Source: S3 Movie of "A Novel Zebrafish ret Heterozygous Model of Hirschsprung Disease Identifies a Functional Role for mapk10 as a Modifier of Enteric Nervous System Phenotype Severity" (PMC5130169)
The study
The authors use zebrafish carrying a mutation in ret, a receptor gene linked to Hirschsprung disease, in which enteric neurons are missing from part of the human bowel. They examine enteric neurons and their progenitors, film gut movement in living larvae, and test a second gene, mapk10.

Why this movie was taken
It is the wild-type (ret+/+) recording, made for comparison with ret mutant larvae. One 7-day-old larva lies free-floating in side view in an agarose trough, lightly anaesthetised with Tricaine. It was fed on days 5 and 6, then moved to a fresh dish so that the gut could be seen without contents. No pigment blocker was used, so dark pigment is present. The image is a single greyscale view; no fluorescent marker is described for it. The gut includes the intestinal bulb (comparable to a stomach) and the intestine, which ends at the anal pore. Recorded at 2.5 frames per second and played 20 times faster; the printed clock runs from 0 to 399 s. Scale bar 0.5 mm.

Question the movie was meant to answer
Does the gut wall move spontaneously in a wild-type larva and, if so, where, in which direction and how regularly?

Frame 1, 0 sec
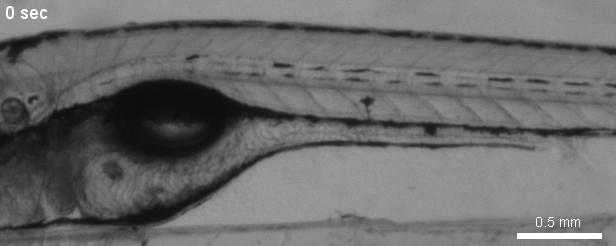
The gut of this 7-day-old larva is a muscular tube whose smooth muscle can contract in travelling waves that mix and move its contents. In other zebrafish work, waves pass rostrally over the bulb and caudally along the intestine. Smooth muscle and interstitial cells of Cajal provide the rhythm, while enteric neurons, derived from the vagal neural crest and dependent on Ret signalling, coordinate and pattern it. This ret+/+ larva sets the normal baseline, against which loss of enteric neurons in mutants can be judged.

Here the wide intestinal bulb lies beneath the gas-filled swim bladder, which blocks transmitted light and hides part of the dorsal gut. The bulb tapers behind the bladder into a narrow intestine that runs under the trunk muscle to the anal region, near where the ventral pigment line ends. Its mottled, ridged texture probably reflects folded epithelium, and no dark food bolus is evident, as expected after moving the larva to a clean dish. No deep constriction stands out, but one frame cannot tell resting tone from a passing wave. Light Tricaine, which blocks voltage-gated sodium channels, keeps the body still but may also dampen enteric nerve activity, so any motility seen could be an underestimate.

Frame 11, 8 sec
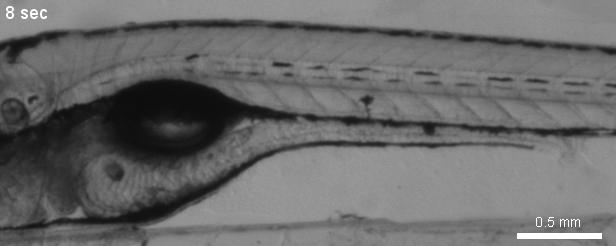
The gut wall is moving on its own: the muscle where the bulb narrows into the intestine, just behind the swim bladder, appears to be contracting. Over about 4 to 8 s the dorsal gut wall draws away from the swim bladder, opening a clear, widening gap, while gut tissue at the junction and first part of the intestine slides caudally relative to the body wall.

The whole trunk, with its muscle segments, also begins to rise, by less than 10 µm so far. This is a smooth shift rather than a twitch, and the gut tissue moves relative to the body wall, so the lift cannot account for it. Whether gut shape change or trunk tone raises the body cannot be told.

Probably circular smooth muscle is squeezing the junction, while longitudinal shortening or pull from neighbouring wall shifts the tissue beside it. The narrowing builds gradually over seconds, as expected of smooth muscle. The contraction is only just leaving the junction, so neither rhythm nor the role of enteric neurons can be assigned yet.

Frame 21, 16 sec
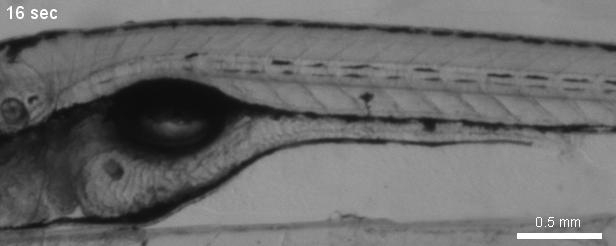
Contraction spreads from the junction in both directions. Over the bulb, a band of bunched folds leaves the junction at about 8 to 10 s and reaches the front half by about 17 s, so this wave runs rostrally at roughly 60 to 80 µm/s. Along the intestine a second front runs caudally, passing the mid-intestine at about 10 s and nearing the hind part by 16 s. The ventral wall bows out by about 10 µm as it passes, probably because fluid is pushed ahead of the squeeze. In other zebrafish work, retrograde and anterograde contractions likewise spread from mid-intestine, with the retrograde ones thought to mix food [PMC7859111].

The gap under the swim bladder is longest at about 10 to 12 s and almost closed by 16 s, as the muscle there relaxes within seconds once the rostral wave has left. The trunk lifts by about 30 µm, peaking near 13 s, then starts to sink. This displacement is nearly simultaneous along the body, unlike the two gut fronts, which take seconds to travel. One wave each way cannot establish a rhythm.

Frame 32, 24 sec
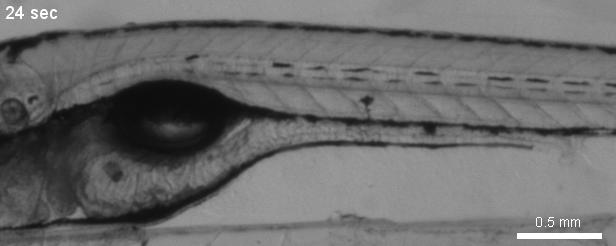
The gut finishes its first caudal wave and starts a second rostral one. The front in the intestine reaches its hind end by about 20 to 25 s, and the bowed ventral wall settles behind it. The trunk sinks back toward its starting height over the same seconds.

Meanwhile the junction behind the swim bladder squeezes again: the gap reopens at about 21 s and lengthens through 24 s. Beside it the rear bulb bunches into taller, more transverse folds with a scalloped ventral edge, from about 19 to 20 s, and the bunched zone is beginning to move rostrally. The first wave's last deformation is still visible in the front bulb at about 20 to 24 s, so consecutive waves nearly overlap in this part of the gut.

The two rostral waves start about 14 s apart, while the intestine has had only one wave so far. The bulb and intestine therefore do not simply share a single beat. Pacemaker cells and smooth muscle probably supply both drives, with enteric neurons able to adjust them.

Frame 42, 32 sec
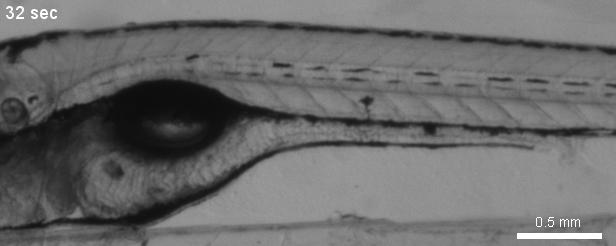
The second rostral wave crosses the bulb. Bunched folds move from the rear bulb at about 24 s to the front half by about 32 s, covering about 0.5 mm in 8 s, a speed close to that of the first wave. The gap at the junction is longest at about 25 to 27 s and nearly gone by 30 s, as the muscle there relaxes behind the departing wave.

This travel explains why parts of the bulb deform out of step. The rear bulb settles toward the pigmented ventral wall while, farther forward, folds near the dark spot become closely spaced parallel ridges, most clearly at about 28 to 31 s, as the wave arrives. Moving toward the blunt front end, such waves would churn contents rather than pass them on, although nothing here reports flow.

The intestine behind is quiet in this interval and the trunk lies near its lowest position. The second bulb wave therefore ran without a caudal partner, so bulb contraction does not need an intestinal wave each time.

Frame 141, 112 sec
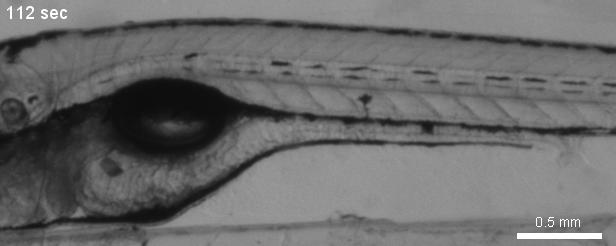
The gut keeps two rhythms going: rostral waves over the bulb, which now falter, and slower caudal waves along the intestine, which do not. Two more rostral waves cross the bulb from about 37 and 52 s. From about 60 to 105 s only weak or partial movements follow, mostly in the front bulb. The intestine nevertheless sends fronts caudally past its middle at about 48 and 84 s, each reaching the hind end about 10 s later with the ventral wall bowing out by about 8 µm. With the first, these waves lie 36 to 39 s apart.

The long opening at the junction, already present at 79 s and widest at about 83 to 87 s, accompanies the launch of the 84 s wave. Junction tissue slides caudally and is streaked along the gut axis, then recoils as the gap closes by 100 to 104 s. The trunk again lifts as a whole, peaking near 52 and 86 s.

The brief opening at 108 s comes with a sudden deformation of most of the bulb at 110 to 112 s, so bulb activity is resuming. The pause probably reflects changing recruitment or neural input, not failure of the gut's drive.

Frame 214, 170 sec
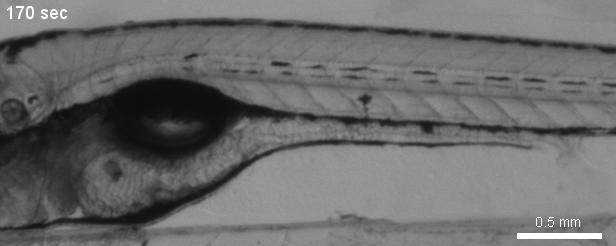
Rostral waves have returned to the bulb as a regular train. Bunched folds leave the rear bulb at about 120, 134, 146 and 159 s, 12 to 14 s apart, and each reaches the front half about 8 to 12 s later. At 151 to 153 s and again near 165 to 167 s a pinch sits under the middle of the swim bladder, the squeezed zone caught on its way forward.

The junction openings, such as those at about 133, 157 and 170 s, mark the moments when the next wave starts. As one gap closes and a shorter one appears farther rostral, the contraction is moving on, not squeezing separately at two sites. The steady spacing suggests a pacemaker, probably interstitial cells of Cajal with smooth muscle, though this view does not identify the cells.

The intestine keeps its slower beat. Caudal fronts pass its middle at about 127 and 167 s, 40 s apart, each running on to the hind end. About three rostral waves thus occur for each caudal one, so food in a fed larva would probably be mixed several times for each push onward.

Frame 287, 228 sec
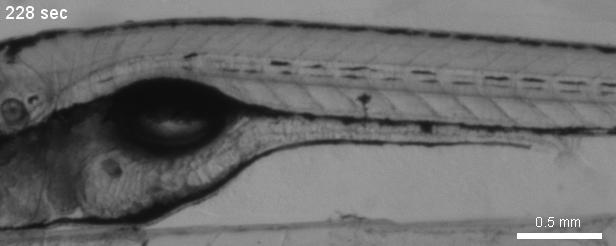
The bulb pauses while the intestine keeps time. One more rostral wave crosses the bulb from about 172 s, and weaker movement fades by about 190 s. The rear bulb then stays calm until about 225 s, with only a short travelling fold in the front bulb from about 212 s. The next caudal front passes the mid-intestine at about 204 s, 37 s after the previous one, and nears the hind end at about 213 s. The intestine therefore does not need a train of bulb waves to trigger it.

The junction gap held open through 196 to 204 s belongs to this intestinal wave: bulb and junction tissue shifts caudally at about 193 to 196 s, then springs back over 208 to 220 s. The trunk also lifts as a whole, peaking near 201 s, just before the wave passes mid-intestine.

At 228 s the rear bulb bunches into tall transverse folds with a scalloped ventral edge, which suggests that its muscle is being recruited again. Pacemaker activity may continue through such pauses without enough muscle responding, or enteric neurons may inhibit the bulb; the movie cannot separate these.

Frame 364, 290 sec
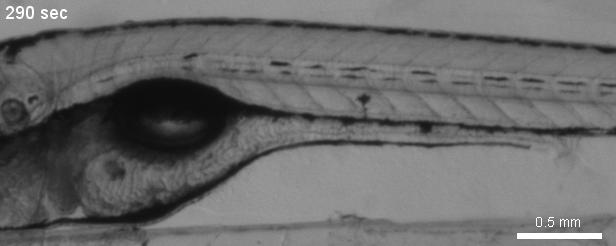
Bulb activity resumes abruptly and settles back into rostral waves. At about 230 to 232 s most of the bulb deforms almost at once, bulging toward the belly. Bunched folds then travel forward from about 245, 257, 270 and 285 s, again 12 to 15 s apart, so the pause was a lull and not fatigue or deepening anaesthesia.

The junction openings at 269 to 271 s and 282 to 286 s mark the starts of the last two waves. As each departs, the dorsal wall falls back against the swim bladder, and it is nearly closed again at 290 s. Folds in the rear bulb at 265 and 278 s lie in the path of passing waves, so their change to oblique, streaky texture probably reflects relaxation behind the front.

The intestine sends another caudal front past its middle at about 247 s and a further one at about 287 s, 43 and 40 s after the preceding ones. Its spacing has barely changed despite the lull in the bulb, which suggests that the two regions have separate timing, probably through their own pacemaker and neural circuits.

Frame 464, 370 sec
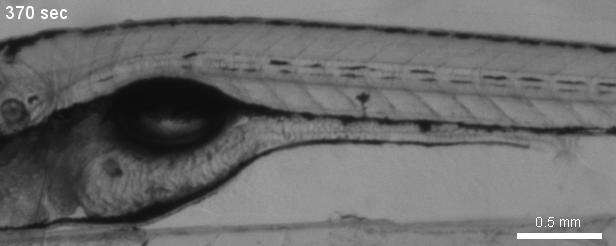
The bulb falls into its longest lull while the intestine carries on. From about 296 to 350 s no clear train of rostral waves crosses the bulb; the main event is a caudal shift of bulb and junction tissue at about 311 to 318 s, with the junction gap open from about 313 to 321 s. Yet the caudal front seen starting near 287 s reaches the hind intestine at about 298 s, another passes the middle at about 325 s and nears the end by 333 to 338 s, and a third sets off at about 367 s. Spacing stays at 38 to 42 s. The intestine is therefore driven independently of the bulb's wave trains, and the lull is not a general loss of muscle function.

The bulb wakes suddenly: at 351 to 356 s its whole length shifts and the junction detaches widely, with the gap largest at 353 to 358 s. The trunk lifts by as much as about 40 µm, peaking near 361 s, then sinks as the gut wall settles.

Overall calibre is unchanged afterwards, so there is no net filling, emptying or lasting spasm. Folds at 337 to 341 s were present while the rear bulb hardly moved, so a folded wall alone does not show active contraction.

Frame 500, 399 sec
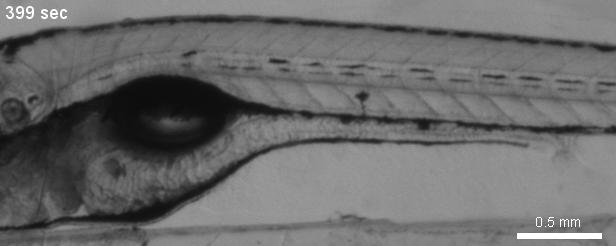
The bulb ends the recording with vigorous rostral waves. One deforms the front bulb and runs to its front end at about 370 to 379 s, and two more leave the rear bulb at about 383 and 393 s. The openings at the junction at 384 and 394 s mark these two starts, so they are successive waves about 10 s apart and not one contraction with two peaks. At 399 s the rear bulb forms tall transverse folds as the last wave moves on and the gap shrinks.

The caudal front that set off near 367 s reaches the hind intestine by about 379 s, and no further one has passed the mid-intestine when the movie ends.

Over nearly seven minutes this ret+/+ gut moved spontaneously in two patterns: rostral waves over the bulb, about 10 to 15 s apart in trains broken by lulls, and ten caudal waves along the intestine at a steady spacing of about 40 s. In 7-day-old larvae studied elsewhere, caudal movements of the distal intestine came at 1.7 per minute [PMC8821699], close to the 1.5 per minute here. What enteric neurons contribute needs the ret mutants.

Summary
The gut of this 7-day-old wild-type larva is a muscular tube whose wall moved on its own throughout, without food in it. Contractions left the region where the bulb meets the intestine in both directions. Rostral waves crossed the bulb at roughly 80 µm/s, seen as bunched folds moving forward, for example from 24 to 32 s and in a train from about 120 to 180 s. Caudal waves ran along the intestine at roughly 60 µm/s, each reaching its hind end about 10 s after passing its middle and bowing the ventral wall out by up to about 10 µm. The gap that opened and closed behind the swim bladder mostly marks the start of these waves.

The bulb worked in trains separated by lulls, the longest at about 296–350 s, while the intestinal waves continued. Gut calibre stayed much the same, so the waves probably mixed and displaced fluid without net filling, emptying or lasting spasm.

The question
The movie answers it. Does the wall move: yes. The gut shifts relative to the body wall, whereas trunk muscle shows no such travelling pattern once whole-body motion is removed. That motion is not trivial: the trunk lifts by 20–40 µm, so the single-line kymograph mixes body movement with bulb movement.

Where: the whole bulb, the junction, and the intestine to near its end.

Direction: rostral in the bulb, caudal in the intestine, as described for zebrafish larvae in other work [PMC7859111].

Regularity: the intestine is regular, with ten waves passing its middle 36–43 s apart, about 1.5 per minute. The bulb is regular within trains, about 10–15 s between waves, but pauses repeatedly.

The study's own ret homozygote recording gives a comparison, one larva only. Rostral bulb waves persist there, but only three short movements appear in the hind intestine, near 20, 125 and 365 s. Homozygotes of this line keep a few neurons in the bulb [PMC7859111], so enteric neurons are probably needed for regular caudal waves, while bulb waves can run with few or none.

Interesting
1. Bulb and intestine keep separate time. The bulb was quiet at about 60–105, 195–225 and 296–350 s, yet intestinal waves passed at 84, 204 and 325 s. Separate pacemakers, or inhibition of the bulb by enteric neurons, could explain this. Confidence is high for the pattern, low for the cause. Calcium imaging of muscle and neurons in both regions, with and without nerve block, would test it.

2. The whole trunk lifts about once per intestinal wave, with peaks near 13, 52, 86, 122, 154, 201, 238, 275, 321, 361 and 394 s, while the head barely moves. The lift follows the mid-intestinal wave by a few seconds at first and precedes it later. Gut contraction may push or pull the body, or trunk tone may share the rhythm. Confidence is high for the lift, low for the cause. Filming larvae with gut movement blocked would separate these.

3. The dark spot in the front bulb changes outline, compact at first, elongated at 112 s and ragged from about 260 s. It could be retained content being mixed, or an overlying organ deformed by the wall. Confidence is high for the change, low for identity. Fluorescent food and optical sectioning would distinguish these.

